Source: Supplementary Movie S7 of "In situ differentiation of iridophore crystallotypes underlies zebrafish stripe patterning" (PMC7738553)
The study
The authors follow iridophores, the light-reflecting pigment cells of zebrafish skin, while the adult pattern of dark stripes and light interstripes forms. Iridophores are densely packed in interstripes and loosely arranged in stripes. The authors test where the cells of each region come from, and whether individual cells change arrangement or move between regions.

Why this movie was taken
Other analyses covered only the middle of the flank, so whole individuals were also imaged repeatedly, to include anterior and posterior regions. One living fish, briefly anaesthetised for each session, was imaged about once a day (the paper gives 33 days for this series; the movie has 28 frames). The reporter is pnp4a:mCherry, a membrane-targeted red protein expressed in iridophores. Frames are greyscale; the signal appears to be inverted (dark = labelled cells), but this is not stated for this movie. Single panel, flank along the body axis; images are rescaled and aligned to control for growth, so body size cannot be compared between frames. No clock or scale bar is visible in the first or last frame.

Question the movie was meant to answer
How does the distribution of labelled cells change over the flank as the pattern develops, and does this differ between body regions?

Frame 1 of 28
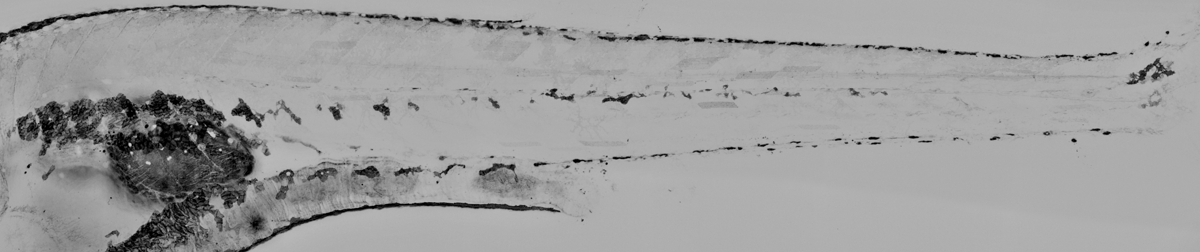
Iridophores are neural-crest-derived pigment cells that reflect light from stacks of guanine crystals. pnp4a, a purine-synthesis gene, is strongly expressed in them, so pnp4a:mCherry outlines their membranes. In adult skin they pack into sheets in the light interstripes and spread loosely in the dark stripes, where melanophores, unlabelled here, add the dark pigment. In earlier work, adult iridophore precursors migrate to the skin from the peripheral nervous system and found the first interstripe near the horizontal myoseptum [PMC6161917]; one model has sheet-edge cells loosening, spreading over the stripe and re-packing beyond it [PMC4446668]. The series asks how labelled cells come to fill the flank, whether head and tail regions follow the same course, and whether loose cells arise by spreading, by rearrangement or from separate arrivals.

The fish is still essentially larval. Labelled cells line the dorsal and ventral margins, as larval iridophores do. Others cover the swim bladder and abdomen, probably largely in the internal lining. A sharply outlined, scalloped block just above the swim bladder lies in line with the mid-flank clusters and could instead be skin. The broad flank is almost empty apart from these small, separated clusters, larger anteriorly and sparser toward the tail, and a group at the tail-fin base. The clusters may be the first adult interstripe cells or deeper larval ones; this frame cannot separate the two. The diffuse signal in the gut is probably autofluorescence.

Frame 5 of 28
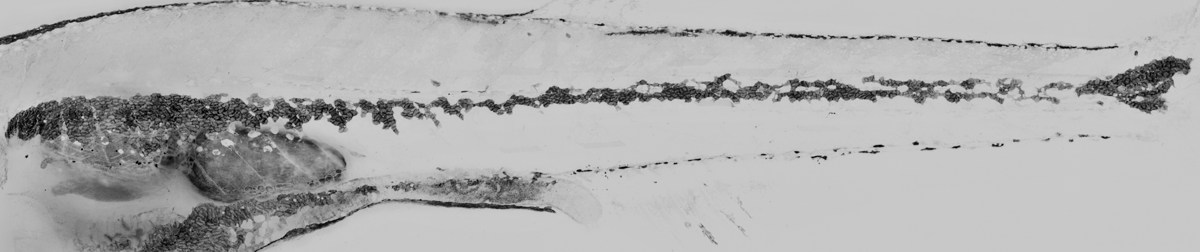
Over about four days the flank's iridophores build the first interstripe, joining scattered mid-flank clusters into one nearly continuous band. The anterior trunk clusters thicken roughly in place until they meet. New patches appear between the posterior ones, and the group at the tail-fin base enlarges and extends forward, so the gap just ahead of it is the last to fill. The band thus assembles from many local sites, not as a single head-to-tail wave, in line with earlier reports of segmental clusters that multiply and merge [PMC4446668]. Local division plus newly arriving or newly differentiating cells probably drives this; daily images cannot apportion them. The posterior band is still lacy along its dorsal edge, while the future stripe regions on both sides stay almost empty, so no loose population is spreading there yet.

This growth supports reading the clusters as first adult interstripe cells. The scalloped block above the swim bladder closes up and becomes the front of the same band, so many of its cells are probably in skin. The paler swim-bladder covering goes with a paler sheet in the same frame, so it is not evidence that its cells have thinned or gone.

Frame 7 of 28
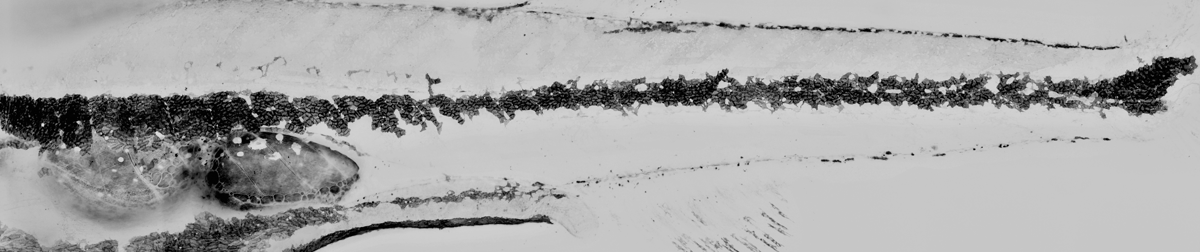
Over about two days the iridophores consolidate the first interstripe from a lacy band into a nearly continuous sheet. Posteriorly, the double strands thicken and most of the holes between them close. The gap ahead of the tail-fin base, the last to join, is now bridged. Cells fill spaces beside existing cells, which fits local division, though new differentiation could contribute. The anterior band keeps a smooth dorsal edge but a ragged ventral one, so widening differs between regions.

In the anterior trunk, faint, separated labelled cells first appear just dorsal to the band, in the future stripe. They could be newly differentiated cells that are starting to express pnp4a:mCherry, or cells leaving the sheet; daily images cannot decide. A small dorsal patch farther back, already present earlier, grows and now touches the band, so contact with the sheet does not prove origin from it.

Rounded cells along the swim bladder's margin, probably fat cells, enlarge.

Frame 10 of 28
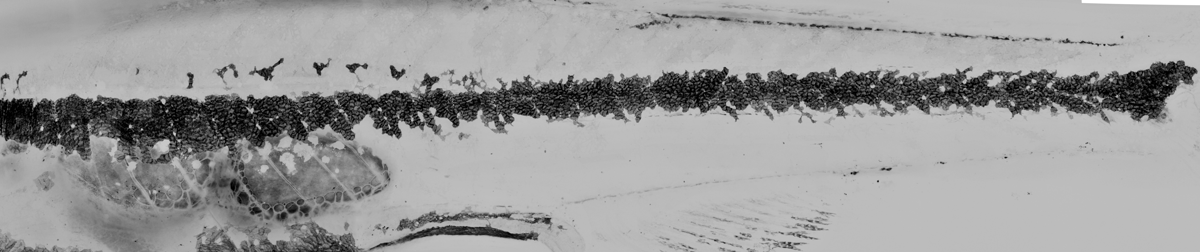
Iridophores now found a second population in the future dorsal stripe while the first interstripe seals. The faint cells seen dorsal to the anterior sheet become strongly labelled, compact small clusters that stay almost in place, roughly one per body segment in spacing and mostly still separated from the sheet by empty skin. This favours local differentiation, with rising pnp4a:mCherry, over cells leaving the sheet, although daily images could miss a quick move. The spacing may reflect arrival along segmental nerves. These clusters are tightly packed, so the future stripe does not begin in a purely loose arrangement. More loose cells appear just behind this row, close to the sheet; farther toward the tail the dorsal flank stays almost empty, so this phase begins anteriorly.

The posterior sheet closes most remaining holes, and paler cells fringe its ventral edge, perhaps recent additions. The larval row along the ventral margin becomes sparser, through cell loss or because thickening tissue obscures it.

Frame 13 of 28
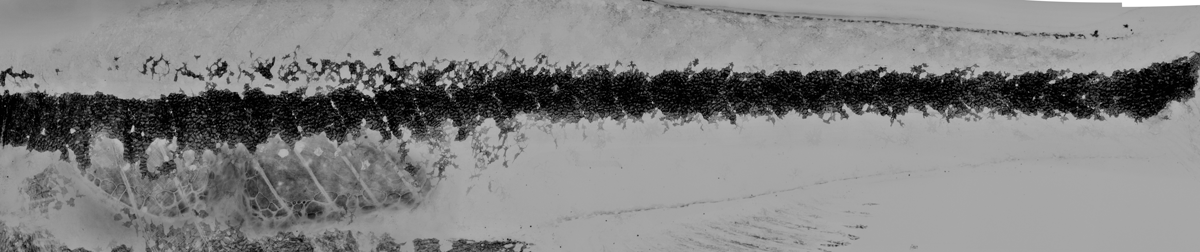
The iridophores now populate the future stripes on both sides of the sealed first interstripe. Dorsally, the anterior clusters stay roughly in place while new cells fill the spaces between them, mostly within one day, turning the row into an open network. Near the swim bladder's rear this network meets the sheet; farther forward a thin empty strip still separates them.

Ventrally, just behind the swim bladder, faint, spindle-shaped cells appear in previously empty skin, some well away from the sheet. Within two days they give way to more numerous, branched and strongly labelled cells in loose strands. Faint label that strengthens suggests recent differentiation, probably followed by division. Other strands touch the sheet's ventral edge, so some cells could have left it, but the sheet shows no thinning there.

The ventral stripe region thus starts later than the dorsal one and farther back, although swim-bladder signal could hide cells over the abdomen. Toward the tail, only short fringes border the sheet.

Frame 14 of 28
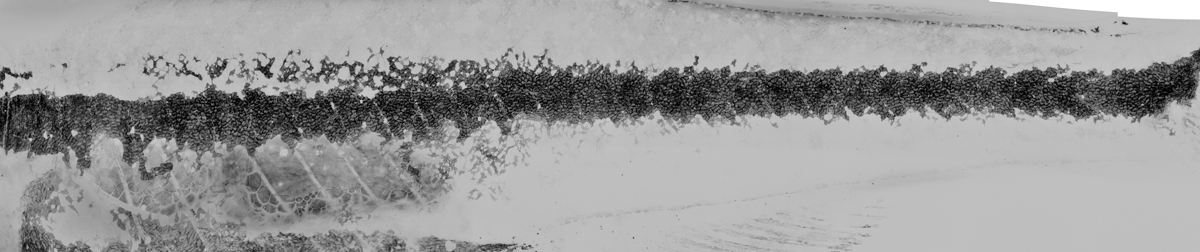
The loose ventral iridophores spread over more of the future stripe, while the first interstripe sheet keeps its arrangement. Behind the swim bladder, branched labelled cells become more numerous and reach slightly farther tailward and ventrally, many separated from the sheet by empty skin. This fits continuing differentiation and division, though some cells may also move. Dorsally, a few more cells appear at the rear of the open network, so both loose populations are extending toward the tail.

In the anterior sheet, the same small gaps persist in nearly the same relative positions, so no large-scale rearrangement is visible over this one day. Its ventral tongues change only slightly. The sheet's paler signal matches a frame-wide contrast change and is not evidence of cell loss.

Low on the anterior abdomen, a pale labelled patch becomes larger and more continuous, and a small cluster nearby gains cells. The patch expands a lot for one day, so deeper lining cells coming into view may explain part of it. At the tail-fin base, a few faint cells now appear just ventral to the sheet, far from the loose cells behind the swim bladder, so ventral colonisation has a second starting site. The rest of the posterior flank is little changed.

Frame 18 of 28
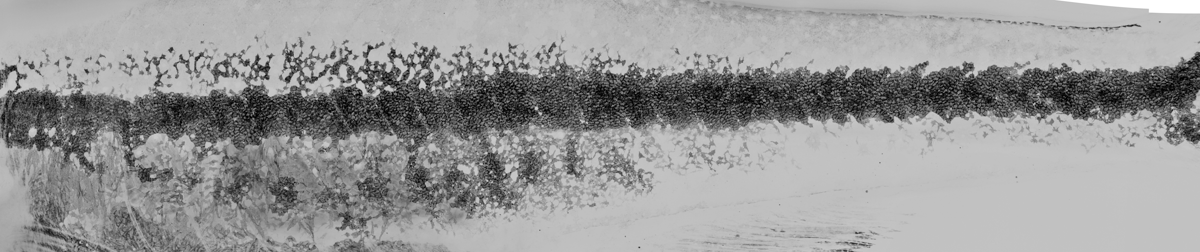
The loose ventral iridophores spread rapidly toward the tail, and some now pack into dense patches. Ahead of the branched cells, faint, thin cells appear in empty skin and become a strongly labelled network within one to two days. Behind the swim bladder this supports a tailward wave of differentiation followed by division, more than cells moving out of the sheet, whose ventral edge does not retreat there. Within the network, small groups become tightly packed roughly in place, about one segment apart. They may begin the next ventral interstripe; local division, compaction or both could produce them. Similar patches and loose cells emerge over the abdomen, clearer than the deeper signal.

The anterior sheet behaves differently. Unlabelled gaps within its ventral part widen, so its unbroken depth falls by about a third. The dense cells below the gaps stay packed, joined to the sheet only by narrow bridges, and a dense hooked arm persists farther back. Here the sheet itself appears to be starting to split.

The ventral cells at the tail-fin base multiply and some condense, while sparse loose cells form along the posterior sheet. Dorsally, cells open some early compact clusters into strands and rings, but a new dense clump packs close to the sheet as the network extends toward head and tail.

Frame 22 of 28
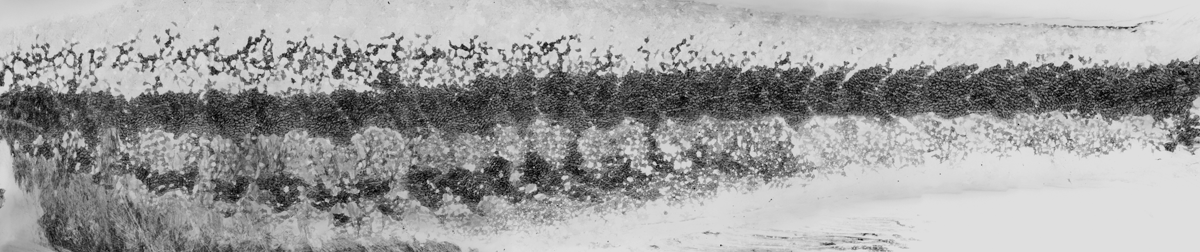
The ventral iridophores now resolve into two arrangements: a second, ventral interstripe and a loose stripe population between it and the first. The separate dense patches widen roughly in place, and their neighbours join over about two days, first above the abdomen and then behind it. This supports my earlier suggestion that they begin the next interstripe, which, like the first, assembles from several sites. Narrow dense columns bridge the bands about one segment apart, perhaps following segment boundaries or nerve routes; one behind the abdomen darkens strongly by frame 20.

At the front, part of the new band is continuous with the old. The gaps inside the first interstripe enlarge and loose cells occupy them, leaving a dense ventral strip and arm that reach down to the first abdominal patch. This looks like a splitting of packed cells between two interstripes, so the first interstripe does not keep its border there, although it does farther back.

The packed region extends tailward behind the loose front, and sparse cells below the posterior sheet multiply into a nearly continuous loose strip. Pale cells appear ventral to the new interstripe, probably recent additions.

Dorsally, the network stays mostly open and expands dorsally, but one dense clump beside the sheet compacts and fuses with its edge.

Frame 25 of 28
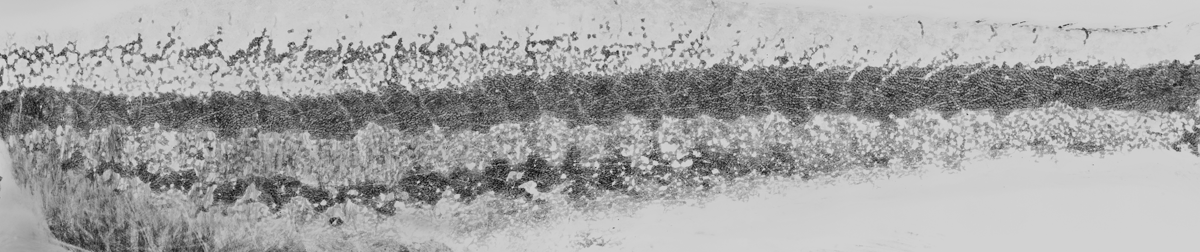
The iridophores complete a split at the front and begin a new packed site near the tail. Anteriorly, loose cells now separate the first interstripe from the dense strip that had been its ventral part, and that strip forms the front of the ventral interstripe. Cells there either stayed packed while those between them loosened, or were replaced; daily images cannot say.

In the strip ahead of the tail-fin base, cells become more numerous, and a few at its ventral edge gather into a short, tightly packed patch that lengthens in place while its neighbours stay loose. This packing arises away from the first interstripe, so it is unlikely to be an outgrowth of that sheet; local division, compaction or both probably drive it.

Dorsally, the dense clump beside the sheet opens into strands and single cells, so dense packing in the future stripe was transient. Loose cells increasingly occupy the thin empty strip between network and sheet, while outer clusters become denser, perhaps an early dorsal interstripe.

The columns bridging the ventral bands become paler relative to the sheet itself, so their cells probably loosen. The clefts in the posterior sheet's dorsal edge narrow but persist. Elsewhere the first interstripe stays packed, so conversion between arrangements is local.

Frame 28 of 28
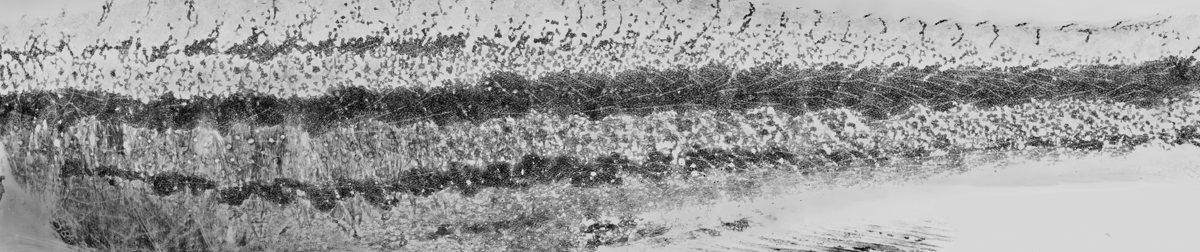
The iridophores complete the ventral interstripe and begin a dorsal one, mostly within regions first occupied by loose cells. Ventrally, the patch near the tail lengthens forward and joins the front packed band, leaving a nearly continuous strip, still thin posteriorly. Dorsally, outer clusters of the anterior network widen and merge roughly in place into a dense row, supporting my earlier suggestion of a dorsal interstripe. Local division, compaction or both probably do this. The first interstripe stays in place; its posterior part becomes roughly a fifth narrower in these rescaled frames, which growth of the surrounding flank could produce without cell loss.

Separate cells multiply tailward and dorsally beyond the dorsal row, consistent with new differentiation ahead of packing. Near the posterior dorsal margin, labelled cells form more and more short, evenly spaced rows, possibly on developing scales. New dense clusters also appear above the anal fin, perhaps the start of another ventral interstripe.

In the posterior ventral stripe, cells become more distinctly separated, probably through local spacing. Over the abdomen, loose cells become hard to resolve against deeper signal, so their loss cannot be inferred.

Across the series, most regions share loose colonisation then local packing but differ in timing and starting sites, whereas the anterior ventral band splits from the first interstripe; origins still require lineage tracing.

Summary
Iridophores pattern the flank by filling empty skin, then packing tightly in some places and staying or becoming loose in others. The 28 frames cover about 33 days. At the start, labelled cells occupy the larval margins, the abdomen and scattered mid-flank clusters. By frame 5 the clusters have mostly joined, and by frame 7 they form a nearly continuous, still lacy first interstripe, which seals by frame 13. Faint dorsal cells appear anteriorly at frame 7, form compact clusters by frame 10 and become an open network by frame 13; another dense clump beside the sheet opens by frame 25. Ventral loose cells appear behind the swim bladder by frame 13 and at the tail-fin base from frame 14. By frame 18, dense patches form within this ventral population, and they join by frame 22 while cells nearer the first interstripe stay loose. At the front, the first interstripe itself splits: gaps widen within its ventral part (frames 14–22), and by frame 25 the dense strip below them is the front of the ventral interstripe. A patch near the tail packs by frame 25 and joins by frame 28, when a dorsal interstripe is also forming. Faint label that later strengthens fits differentiation followed by division; neither was measured here, but short time-lapses from the same study mark dividing loose cells and cells newly gaining the reporter.

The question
The movie answers the distribution question clearly for this fish, but only partly explains how the cells get there. Labelled cells go from scattered clusters (frame 1) to one dense sheet (frames 7–14), then to stripe populations flanking it (frames 10–22), and finally to further dense bands (frames 18–28). Regions differ in timing and starting site: dorsal colonisation begins anteriorly, ventral colonisation begins behind the swim bladder, and the tail adds its own ventral site. Behind the swim bladder and toward the tail, loose cells often appear apart from the sheet, which keeps its place. The anterior ventral flank is an exception, because packed cells there pass from one continuous sheet into two interstripes with loose cells between. The study describes this fish as one of a minority with transient dense dorsal clusters and such a split, so these events are not the usual course. Whether individual cells loosen, move or are replaced remains open, because single cells cannot be followed daily and signal over the abdomen obscures some of them.

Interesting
1. Dense bands assemble from several patches (frames 1–7, 18–28). The ventral patches, early dorsal clusters and clefts in the posterior sheet repeat at similar intervals, about one body segment. The patches could reflect separate progenitor arrivals at segmental nerves. I am confident of the multiple sites and spacing but not of the nerve link. Multicolour clonal labelling with a nerve reporter, plus local nerve ablation, would test it.

2. Dense packing is locally reversible as a regional state. The anterior sheet splits around widening gaps (frames 14–25), and a dense dorsal clump opens into stripe cells (frames 19–25). Melanophores or other cells filling the gaps could drive loosening. Alternatively, packed cells could be lost and replaced: earlier time-lapse work found stripe-region iridophores dividing about ten times more often than interstripe ones [PMC6161917]. The changes are clear; the cause is a guess. Imaging with a melanophore reporter, local melanophore ablation and tracking of photoconverted iridophores would separate loosening, migration and replacement.

3. By frame 28, fine unlabelled arcs cross the posterior sheet, and short rows of labelled cells recur near the dorsal margin. Growing scales, which carry their own pigment cells [PMC3667786], may overlie or guide iridophores. My confidence is low, as scales could merely mask signal. A scale reporter with depth-resolved imaging, and scale-less *eda* mutants, could distinguish these possibilities.

